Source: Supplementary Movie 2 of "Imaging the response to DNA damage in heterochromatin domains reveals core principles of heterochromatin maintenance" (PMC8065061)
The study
The authors use a UVC laser coupled to a confocal microscope to damage chosen pericentric heterochromatin domains in living mouse fibroblasts, and study how heterochromatin responds. The cells are NIH/3T3 engineered to express GFP-tagged human DDB2, a UV damage sensor that mouse fibroblasts express at very low levels.

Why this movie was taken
It is the long time course (about 12 h) of one nucleus hit locally with the laser (266 nm, 50 ms). Only the live DNA stain Hoechst 33258 is shown, in grey; the bright spots in the nuclei are chromocenters, clusters of pericentric heterochromatin. GFP-DDB2 is not displayed. A superimposed white arrowhead points to the irradiation site; other chromocenters in the same nucleus were not targeted. There are 24 frames: before UVC, 8 min, 30 min, 1 h 45, then every 30 min until about 12 h, so the early intervals are uneven. Played at 2 frames/s. No clock or scale bar is visible in the frames supplied.

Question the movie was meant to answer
Does the Hoechst appearance of the targeted heterochromatin domain change over the hours after UVC damage, and if so how and when, compared with untargeted domains?

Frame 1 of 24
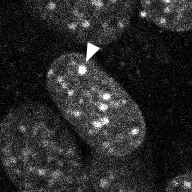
This interphase fibroblast nucleus is still undamaged, and it keeps its pericentric heterochromatin packed into chromocenters. In mouse cells these are clusters of pericentromeres from several chromosomes, built on AT-rich major satellite repeats. They carry H3K9 methylation and HP1 and are largely silent, but in other mouse fibroblasts their compaction did not depend on HP1, and they behaved like collapsed chromatin globules (PMC7163299). Hoechst binds the minor groove of AT-rich DNA, so a chromocenter shines both because of its sequence and because its DNA is dense; a loss of signal there could mean loosening, but also less dye binding or movement out of focus.

The targeted domain, beside the arrowhead near one end of the nucleus, is compact, rounded and the brightest in this nucleus. About ten smaller or dimmer chromocenters lie elsewhere in the same nucleus and serve as internal controls, as do those of the neighbouring cells. The smooth nuclear outline and the absence of condensed chromosomes fit a healthy interphase cell.

The UVC pulse should create pyrimidine dimers in the targeted domain. From other work, DDB2 recognises such lesions, helps open the chromatin and hands over to XPC for nucleotide excision repair; the GFP-DDB2 these cells express is not shown. The test is whether the dense domain decompacts for repair, and whether it then regains its compaction.

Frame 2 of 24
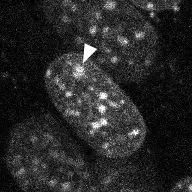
Within about 8 min of the UVC pulse, the targeted chromocenter has decompacted. Its single saturated, sharp-edged spot has become a dimmer, grainy patch covering about 1.7 times the area, blending into the surrounding nucleoplasm. The same satellite DNA now appears to occupy more space, so there is less Hoechst signal at each point. Bleaching or dye loss alone would dim the domain without widening it, and a general focus shift should have blurred the other chromocenters in this nucleus, which stay compact and about as bright as before. The response is therefore local to the damaged domain rather than nucleus-wide.

Such speed fits early lesion recognition, before most repair is likely to be finished. Other live imaging attributes the opening of UV-damaged heterochromatin to DDB2, with loss of linker histone (PMC8629891), so DDB2 binding is probably the trigger here, although this channel cannot show it. In a companion movie of another nucleus, the hit domain swells and fades progressively over roughly 6 to 8 min, which suits a biological process better than an instantaneous effect of the laser. The nucleus keeps its smooth outline, with no sign of general collapse, while the neighbouring cells have shifted position.

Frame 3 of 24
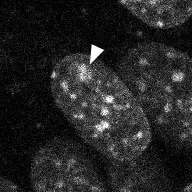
By 30 min the damaged chromocenter is still open and has probably loosened further. Its satellite DNA now forms a larger, irregular patch, stretched along one direction with a ragged edge, where at 8 min it was a rounder grainy cluster. The wider spread without a return of the tight bright core argues against a brief laser shock that relaxes within minutes, and suits decompaction that persists while repair factors work. The other chromocenters in this nucleus, such as the compact pair near its middle, keep their sharp spots, so the loosening remains confined to the hit domain.

Most of the opening came within the first 8 min, and the later gain is smaller. In other work DDB2 is released as repair proceeds, so lesion processing is probably under way here, but Hoechst cannot report it. Part of the changed shape could reflect a slightly different optical section, since the nucleus has shifted a little and its neighbours have moved more.

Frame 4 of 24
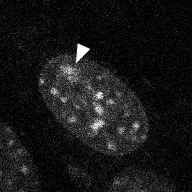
At 1 h 45 the damaged chromocenter is still decompacted and has not begun to recover. Its satellite DNA lies in a diffuse, uneven patch, with a brighter part toward the nuclear edge and a fainter extension toward the interior. The patch looks dimmer than at 30 min, but so does the whole nucleus. Measured above the nucleoplasm, the domain still reaches about 0.8 of the contrast of the central untargeted chromocenters, the same as at 30 min, so its opening has neither reversed nor clearly deepened. Those controls keep clear, compact cores.

Over these 75 min the domain changes far less than in the first 8 min, so the opened state is sustained. The lesions, or the factors bound to them, probably still hold the chromatin open: in other work, cyclobutane dimers are repaired only slowly even in human cells, and DDB2 keeps being recruited to lesions that are not excised (PMC7522231). The nucleus covers about 15% more area than before UVC, mainly through greater width, perhaps because it has flattened or is cut at a different level; its general dimming would fit either. It stays smooth and oval, with no sign of apoptotic condensation, while its neighbours have moved away.

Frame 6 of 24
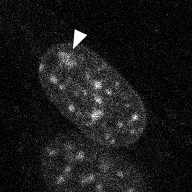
By about 2 h 45 the damaged chromocenter is still decompacted and has become fainter, with no sign of recompaction. Its satellite DNA forms a low-contrast, elongated patch whose brightness is now fairly even along its length, since the brighter part near the nuclear edge has faded. Relative to the central untargeted chromocenters its contrast has fallen from about 0.8 to 0.6, mostly in the last 30 min. The controls dimmed slightly too, so a focal shift explains part of this, but not the greater loss in the hit domain. The satellite DNA has probably loosened a little more, or some has spread out of the optical section; the controls keep compact cores and their places relative to one another, so the nucleus as a whole is not losing its heterochromatin.

The opened domain has not spread into the wider nucleus. It remains one coherent patch in the same place, which suggests that chromatin-fibre connectivity, and perhaps retained heterochromatin marks and proteins, hold it together while it is loose. Persistent lesions or bound repair factors could explain the delay, but Hoechst cannot separate unfinished repair from slow refolding after it. The nucleus remains smooth and intact, and a neighbouring cell's nucleus has moved close beside it.

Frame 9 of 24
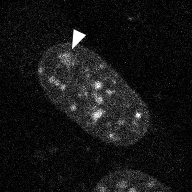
At about 4 h 15 the damaged chromocenter is still decompacted, so the open state has now outlasted the initial opening many times over. Its satellite DNA remains a grainy, low-contrast patch. It looks slightly shorter and fainter than at 2 h 45, but it has not regained a dense core, so I would not call this recompaction.

The untargeted chromocenters set the scale for ordinary change. The row of spots near the damaged domain, which was there before UVC and recently looked like one elongated body and a smaller spot, again resolves into three touching beads, through chromatin movement or a slight tilt of the nucleus. It and the central chromocenters keep distinct bright cores. General dye loss therefore cannot explain the persistently weak signal of the hit domain.

Recompaction may be waiting on more than lesion removal. In other work, UV repair displaces old histones and brings in new ones, which must regain silencing marks such as H3K9me3. A similar delay is possible here, but Hoechst cannot show it. The nucleus stays intact and in interphase.

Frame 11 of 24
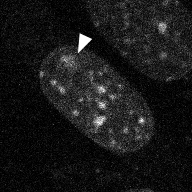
At about 5 h 15 the damaged chromocenter is still decompacted, with no sustained step toward recovery. Its satellite DNA looked slightly more concentrated at 4 h 45 but is again a diffuse, grainy patch, so that change is no larger than ordinary frame-to-frame variation. The slight shortening and fading I described at 4 h 15 probably belongs to the same variation.

The row of beads near the damaged domain now appears as two spots instead of three, which fits small chromatin movements or nuclear tilt more than a spreading response. The central chromocenters keep compact cores and nearly the same arrangement, so the dye and focus can still reveal dense heterochromatin where it exists.

The open state therefore seems actively maintained or slow to reverse, by remaining lesions, bound repair factors or incomplete rebuilding of silent chromatin; Hoechst cannot say which. A neighbour with a larger nucleus has migrated alongside, while the damaged nucleus keeps its smooth interphase shape.

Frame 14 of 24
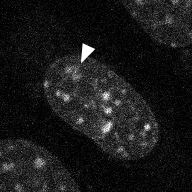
By about 6 h 45 the damaged chromocenter is still decompacted and is at its faintest so far. Its contrast above the nucleoplasm has drifted down to just under half that of the central untargeted chromocenters, from about 0.6 at 5 h 15, while those controls keep theirs. General dye loss or defocus therefore does not explain the drop. The patch now resolves into two or three small clumps with paler chromatin between them, but each clump is weak and the domain as a whole is no narrower, so this looks like thinning rather than gathering.

The clumps could be separate satellite arrays, perhaps from different chromosomes in the cluster, drawn apart within the loose domain. In other work, chromocenters forced open by a transcriptional activator also became spotty, as if substructures decondense individually (PMC7163299). A small tilt of the section through an uneven patch could give the same picture, and this is a single time point. The open state has thus lasted most of 7 h without recovery.

The nucleus has gained a shallow indentation on the side facing a neighbouring nucleus that has just moved in, probably from mechanical forces as the cells move, yet its untargeted chromocenters keep their arrangement.

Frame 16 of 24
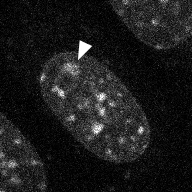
By about 7 h 45 the damaged chromocenter has regained some brightness but is still broad, so at most it is beginning to recompact. The separate clumps of 6 h 45 gave way by 7 h 15 to one rounder, brighter patch, and the domain is still a single patch now, clearer against the nucleoplasm although slightly elongated and grainy. Its contrast has risen from just under half to about two thirds of that of the central untargeted chromocenters, which did not brighten, so a general gain in dye or focus is unlikely to explain it all, though nuclear tilt could contribute. This only returns it to the level of about 3 to 4 h after damage. The patch has not narrowed beyond its usual range and still lacks the controls' tight bright cores.

The satellite DNA appears to be held as one connected domain, since the clumps did not stay apart. Falling lesion load or release of repair factors could let it begin to draw in, but Hoechst cannot show either. Opening took minutes, whereas any gathering appears only after hours, so closing probably depends on slower steps such as finishing repair or restoring silent chromatin. The shallow nuclear indentation has largely relaxed, consistent with a transient mechanical cause.

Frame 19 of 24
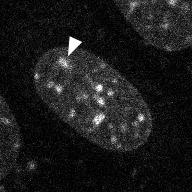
By about 9 h 15 the damaged chromocenter has clearly recompacted in part. The main step fell between 8 h 15 and 8 h 45: its satellite DNA drew in from a broad grainy patch to a narrower, brighter body, losing about a third of its area in 30 min and forming a denser core toward one end with a fainter tail. It keeps that narrower form now, with most of the tail gone, at 0.8 to 0.9 of the contrast of the central untargeted chromocenters. Those controls barely changed on average, so focus or dye gain is unlikely to explain it. The domain approaches the weaker controls in brightness but is still grainier than the strongest.

Loose chromatin thus collapses quite abruptly into one core after hours in the open state. In other work, chromocenters compact independently of HP1 and switch sharply between open and compact states (PMC7163299), so the satellite chromatin may fold back on itself once too few lesions or bound repair factors remain to hold it open; returning linker histone could also help. Hoechst shows none of this, and regained density need not mean that repair is complete or that silencing marks are restored.

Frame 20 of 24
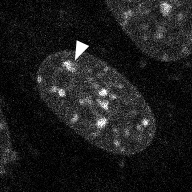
By about 9 h 45 the damaged chromocenter has kept the compaction it regained, and may have tightened slightly more. Its satellite DNA forms a coherent, elongated body with a dense core at one end and a fainter shoulder toward the nuclear interior, so the tail I described as mostly gone at 9 h 15 is still partly there. The core now compares with the mid-strength controls, but the domain remains longer and less even than the tightest ones.

The extra gain over these 30 min is small. Untargeted central chromocenters also changed shape, one broadening into a wedge and its neighbour dimming, probably through chromatin motion or slight nuclear tilt. The persistence of the dense state is therefore stronger evidence than the increase itself.

Uneven compaction along the domain could mean that some satellite arrays refold before others, perhaps where fewer lesions or bound repair factors remain; Hoechst cannot test this.

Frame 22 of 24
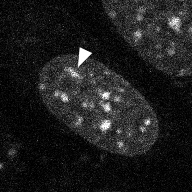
By about 10 h 45 the damaged chromocenter remains narrower than in its open state, but it has lost some of the density it had regained. Its satellite DNA has drawn out into a thinner, longer bar, grainy and dimmer than at 9 h 45: its contrast has slipped from about 0.9 to 0.75 of that of the central untargeted chromocenters. Its area has hardly changed and is still well below that of the diffuse patch, so this is not a return to the open plateau. The central controls keep bright, compact cores, although a small one at the nuclear edge has also dimmed, so a slight tilt or focal shift probably explains part of the change.

The densest part, at the outer end at 9 h 45, now lies nearer the middle of the bar. That weakens my idea that one end refolds before the other; the satellite DNA more likely rearranges as a flexible, connected domain. Recompaction therefore looks uneven rather than a steady return to a round core, perhaps because remaining lesions or bound repair factors still loosen parts of the domain, which Hoechst cannot show.

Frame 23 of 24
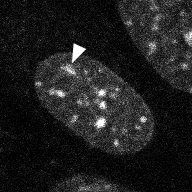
By about 11 h 15 the damaged chromocenter has held its partial recompaction without a further step. Its satellite DNA still forms an elongated, grainy bar, slightly shorter than at 10 h 45. Its contrast relative to the central untargeted chromocenters is unchanged at about three quarters, so the density lost since 9 h 45 has not come back. Those controls look a little crisper, which better focus or a small nuclear tilt could explain.

The domain has not slipped back to the broad patch of the open plateau: its area remains about two thirds of the smallest values of that period or a little more, so the later dimming was not a full renewed opening. It now resembles the elongated untargeted chromocenter nearby, although that one has a brighter core. An elongated shape is therefore not in itself a sign of damage; the lower, grainier density is the better evidence of incomplete recovery. Residual lesions or unfinished restoration of the chromatin may still limit packing, but Hoechst shows neither. The nucleus stays smooth and in interphase while its neighbours migrate.

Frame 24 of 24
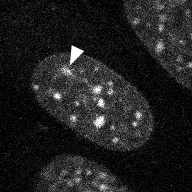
By about 11 h 45 the damaged chromocenter is still only partly recompacted at the end of the movie. Its satellite DNA forms a shorter, grainy patch with a modest core and a diffuse fringe, dimmer than the bar at 11 h 15, at about two thirds of the contrast of the central untargeted chromocenters. Other untargeted chromocenters changed as well: the elongated one nearby is now a single round spot, and several small ones have become sharper. The optical section or nuclear tilt has therefore probably shifted, and neither the shortening nor the dimming counts as a new step.

Over the whole course, the hit domain opened within 8 min, stayed broad for about 8 h while growing fainter until 6 h 45, then narrowed and brightened, mainly between 8 h 15 and 8 h 45. It kept that narrower form, but its density slipped back after about 10 h and never regained the original bright, compact core. Untargeted chromocenters never opened in this way, so the response is local. Fast opening with late, incomplete closing suggests that restoring silent chromatin, or clearing the last lesions, is limiting; Hoechst alone cannot separate these. The nucleus stays intact and in interphase, so the domain recovered this far without passing through mitosis.

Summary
Mouse fibroblasts pack AT-rich satellite DNA into dense, silent chromocenters marked by H3K9 methylation and HP1, although in other mouse fibroblasts their compaction did not depend on HP1 (PMC7163299). Before UVC, the targeted domain is the brightest, tightest chromocenter in its nucleus. By 8 min after damage it has decompacted into a wider, dimmer, grainy patch of about 1.7 times the area, and by 30 min it has spread more. DDB2 probably drives this opening, as reported for UV-damaged heterochromatin (PMC8629891), though neither DDB2 nor repair is shown. The domain then stays broad until about 8 h 15 while untargeted chromocenters in the same nucleus keep dense cores. It is not a flat plateau: the patch fades to its weakest at 6 h 45, then brightens somewhat. It draws into a narrower, denser body between 8 h 15 and 8 h 45 and holds this to about 10 h 15. Afterwards it stays narrow but loses some density, and at 11 h 45 it is only partly recompacted. Falling lesion load and release of repair factors could let the chromatin fold back. The nucleus stays in interphase throughout.

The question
Yes: the targeted domain changes markedly, in a way no untargeted domain does. It loses its compact bright core by 8 min (frames 1 and 2) and stays diffuse through frame 17. Its contrast relative to the central untargeted chromocenters falls from above 1 to about 0.8 at 30 min and just under 0.5 at 6 h 45 (frame 14). It partly regains density late, best seen from frame 17 to frames 18 to 21, when the ratio reaches 0.8 to 0.9. Frame 24, at about 0.7, shows that it has not recovered its original core.

The movie answers clearly for local, rapid and lasting decompaction. The late narrowing is also clear, because it persists over seven time points. How far density recovers is less certain, since late changes overlap with tilt or focal shifts that also alter the controls. This is one nucleus, without an unirradiated or sham-laser nucleus, and Hoechst cannot link the timing to repair. A companion movie of another nucleus shows the same local opening, spread over roughly 6 to 8 min, but is too short to show closing.

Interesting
First, the opened domain remains one patch in place for hours instead of dispersing. Chromatin-fibre connectivity or retained heterochromatin proteins may hold it together. I am fairly sure of the coherence, not the cause. Imaging HP1, linker histone and H3K9me3 with satellite FISH, with and without SUV39H1/2, would test this.

Second, closing is late and its main step takes no more than about 30 min, leaving an elongated, uneven domain (frames 18 to 22) where it began round. The satellite chromatin may collapse once too few bound factors hold it open, and its arrays may refold in a new arrangement. Confidence is low to moderate, since this is one nucleus and an untargeted chromocenter is also elongated at times. Three-dimensional stacks with labelled satellite repeats, compared with lesion staining and DDB2, would help.

Third, an untargeted central pair, two touching lobes in frames 1 and 2, appears as a single body by frames 3 to 5 and stays so. The chromocenters may have fused, whether or not damage nearby matters. Confidence is low, because rotation could overlap them, and the nuclear section also widened over this period. Time-lapse stacks of irradiated and unirradiated nuclei would distinguish these.

